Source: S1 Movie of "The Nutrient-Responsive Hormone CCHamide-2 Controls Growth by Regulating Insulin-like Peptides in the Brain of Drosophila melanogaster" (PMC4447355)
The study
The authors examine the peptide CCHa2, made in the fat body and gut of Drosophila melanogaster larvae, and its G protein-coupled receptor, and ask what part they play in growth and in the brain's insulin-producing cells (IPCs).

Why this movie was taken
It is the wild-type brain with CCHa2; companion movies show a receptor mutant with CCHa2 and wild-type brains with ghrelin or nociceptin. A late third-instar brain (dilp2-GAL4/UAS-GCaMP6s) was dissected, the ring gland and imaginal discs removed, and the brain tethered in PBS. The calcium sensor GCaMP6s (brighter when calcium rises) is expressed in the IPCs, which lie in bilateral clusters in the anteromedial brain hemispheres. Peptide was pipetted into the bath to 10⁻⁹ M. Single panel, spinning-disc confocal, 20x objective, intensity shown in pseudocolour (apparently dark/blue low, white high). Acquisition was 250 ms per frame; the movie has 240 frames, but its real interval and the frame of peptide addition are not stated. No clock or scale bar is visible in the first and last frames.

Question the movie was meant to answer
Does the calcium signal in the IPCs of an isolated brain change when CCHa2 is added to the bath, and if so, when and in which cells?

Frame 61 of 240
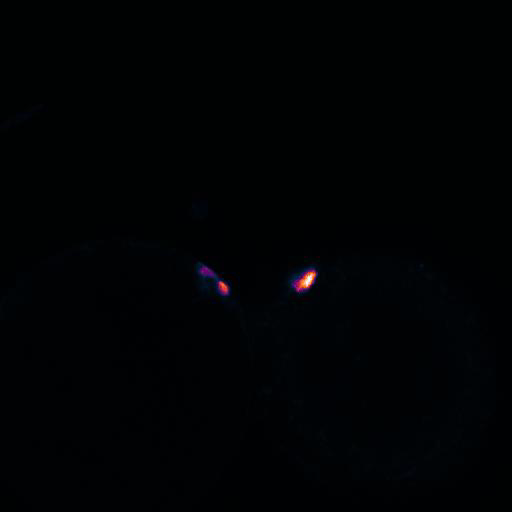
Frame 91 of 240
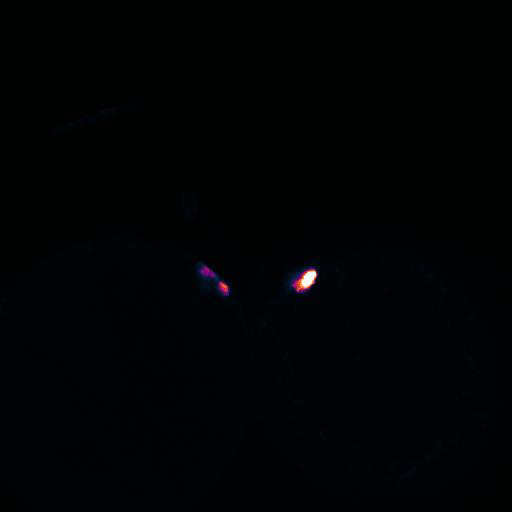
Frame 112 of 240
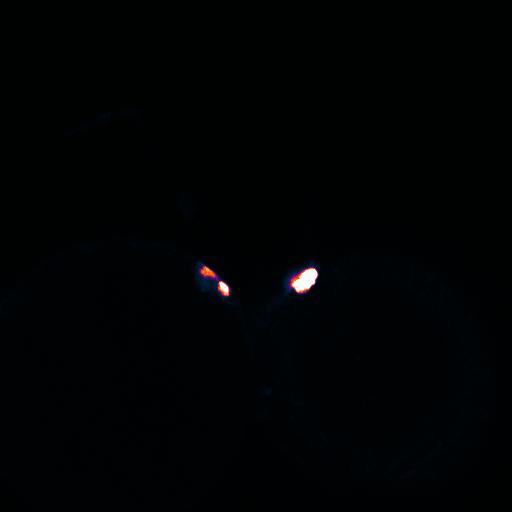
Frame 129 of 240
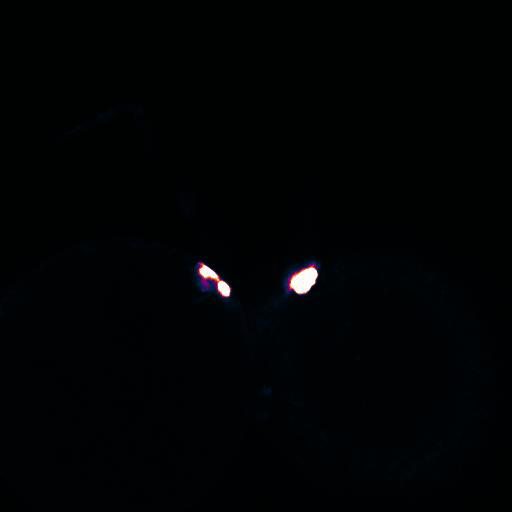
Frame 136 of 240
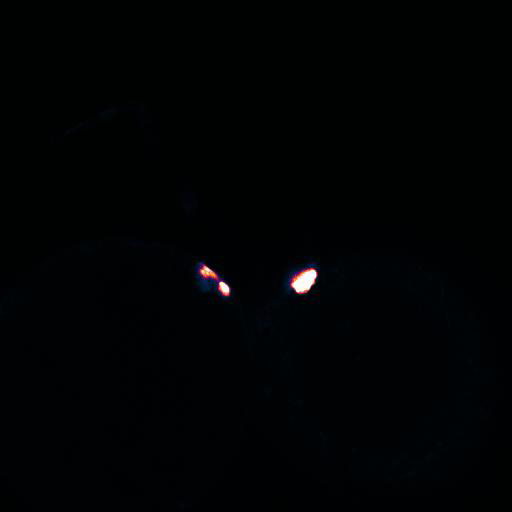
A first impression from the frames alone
The distant midline spot seems to follow the medial/lateral IPCs rather than the brighter compact cluster. Seen: the spot is visible when the lateral and medial cells are relatively high (frames 41, 103, 123, 129, 144, 164). It is faint or absent when the lateral cells are low (48, 110, 136-137, 171; weaker at 196), even when the compact cluster is bright, as at 48, 110 and 171. At frame 164 the compact cluster dips alone and the spot persists. Scattered light from the compact cluster would predict the opposite. Inference: the spot may be a neurite or terminal field supplied mainly by the medial/lateral IPCs, so output calcium would depend on which IPCs are active, not on total somatic signal. The spot is close to the noise and compression floor, and these are sampled frames rather than a measured trace.

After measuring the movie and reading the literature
A distant neurite spot follows one insulin-cell cluster
In one fly larval brain given a gut and fat hormone, a tiny midline spot about 110 pixels behind the insulin-producing cells flickered with the cells on one side and not with the brighter cells on the other (20 of 22 moments when the sides disagreed), as expected if it is a nerve process from the first side.

What is missing comes first: no process can be traced from the left cells to the spot, no single cell is labelled, and no second brain tests the result. One spot in one brain is counted.

Larval insulin-producing cells send processes toward the midline: some cross to the corpora cardiaca of the ring gland, others run on the same side to the subesophageal ganglion (PMC8281472). In this wild-type brain given CCHa2, a small spot appears between the hemispheres, nearly equidistant from both cell clusters. It is dark before the response and lights up at frame 36. The first reader suspected that it follows the left cells and not the brighter compact cluster on the right.

The full traces agree. When the two sides disagree clearly, the spot sides with the left cells in 20 of 22 events; when they move in opposite directions, in 26 of 29 steps. Once the left cells are accounted for, the compact cluster explains nothing (partials 0.09 and -0.02), and this holds where the compact cluster is unsaturated. Eleven of the reader's twelve frames go the stated way relative to trend; frame 164 does not, and 48 and 110 are dim rather than empty.

Light from the compact cluster cannot produce this. The surroundings are flat and the tissue is still, although cluster centroids covary somewhat with the spot, probably because brightening is uneven. As a control, the strips beside each cluster follow their own cluster, in 18 of 22 and 17 of 22 events.

Other evidence is weaker or against. The late raw correlation with the compact cluster is 0.44, since the two sides covary more then. Compression clips the spot and leaves a correlated block below it. The companion movies replicate nothing: their somata hardly fluctuate, and the S2 process, which supports the anatomy, fades without following either cluster.

So co-fluctuation with the left cluster is seen; supply by that cluster is inferred; which left cell, which projection, and any effect on hormone release are untested. The ring gland had been removed. Unseen cells sharing the left cells' drive remain the main rival.

The paper averages somata and does not mention the spot in the passages read; Fig 6A holds a faint unmarked dot. Subset synchrony is known for adult IPC somata (PMC11893105). That a neurite follows its own cells is ordinary. What is left is a modest larval case of one-sided distal calcium after CCHa2, worth testing with unsaturated volumetric imaging and single-cell labels.

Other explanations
Rough weights for what remains; with the best explanation they sum to 100%.
(1) Process of unseen IPCs, either side, sharing drive with the left cells: 10%. For: only one section is seen, and correlation does not show supply. Against: nothing decisive; not tested.
(2) Scattered light from the compact cluster: 2%. Against: 20 of 22 discordant events, partials near zero, flat ring.
(3) Scattered light from the left cluster: 2%. For: right time course. Against: spot is compact, ring does not follow (rho 0.07, 0.26).
(4) Motion or focus: 3%. Per-frame texture shift at most 0.15 px in the response and uncorrelated with the spot (|rho| at most 0.09); texture match 0.08 and 0.25. Cluster centroids do correlate with the spot (left y 0.48 early; left x -0.31 and compact x -0.43 late), probably because centroids move when cells brighten unequally, but a small local z shift is not excluded.
(5) Compression: 3%. The spot is inside one 16x16 block updated on nearly every frame from 36. Codec residue exists: the block below also follows the left (partials 0.59, 0.32) with almost no mean change.
Saturation of the compact cluster is not the cause: the contrast is largest in unsaturated frames.

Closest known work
Nearest: PMC8281472 (passages opened): larval IPCs have contralateral neurites to the corpora cardiaca and ipsilateral ones to the subesophageal ganglion. Same: an IPC process near the midline is expected. Differs: anatomy only.
PMC11893105 (passages opened): adult IPC calcium is synchronised between some but not all cells. Same: subsets differ in timing. Differs: adult, somata, no neurite, no CCHa2.
PMC5055474 (passages opened): larval IPC GCaMP3 response to leucine ex vivo; no neurite result in the passages found.
PMC8177888 (passages opened): larval ring-gland connectome; no activity per neurite in the passages found.
PMC4500396, PMC3788761: search hits only, not opened.
Left as new: in one larval brain, a distal midline IPC site follows one cluster and not the other after CCHa2.

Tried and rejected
Rejected as full explanations: compact-cluster scatter, drift, frozen keyframes, saturation, peptide-addition disturbance. Rejected claim: that the medial cell in particular supplies the spot (unstable between epochs). Withdrawn from my first draft: that neither cluster's position covaries with the spot; the centroids do. Dropped: frame 164 as key evidence. Replication in S2-S4: tried, uninformative (a check crashed part way and was rerun). A check was a typing error without result. The correlated block below the spot was not used as evidence.

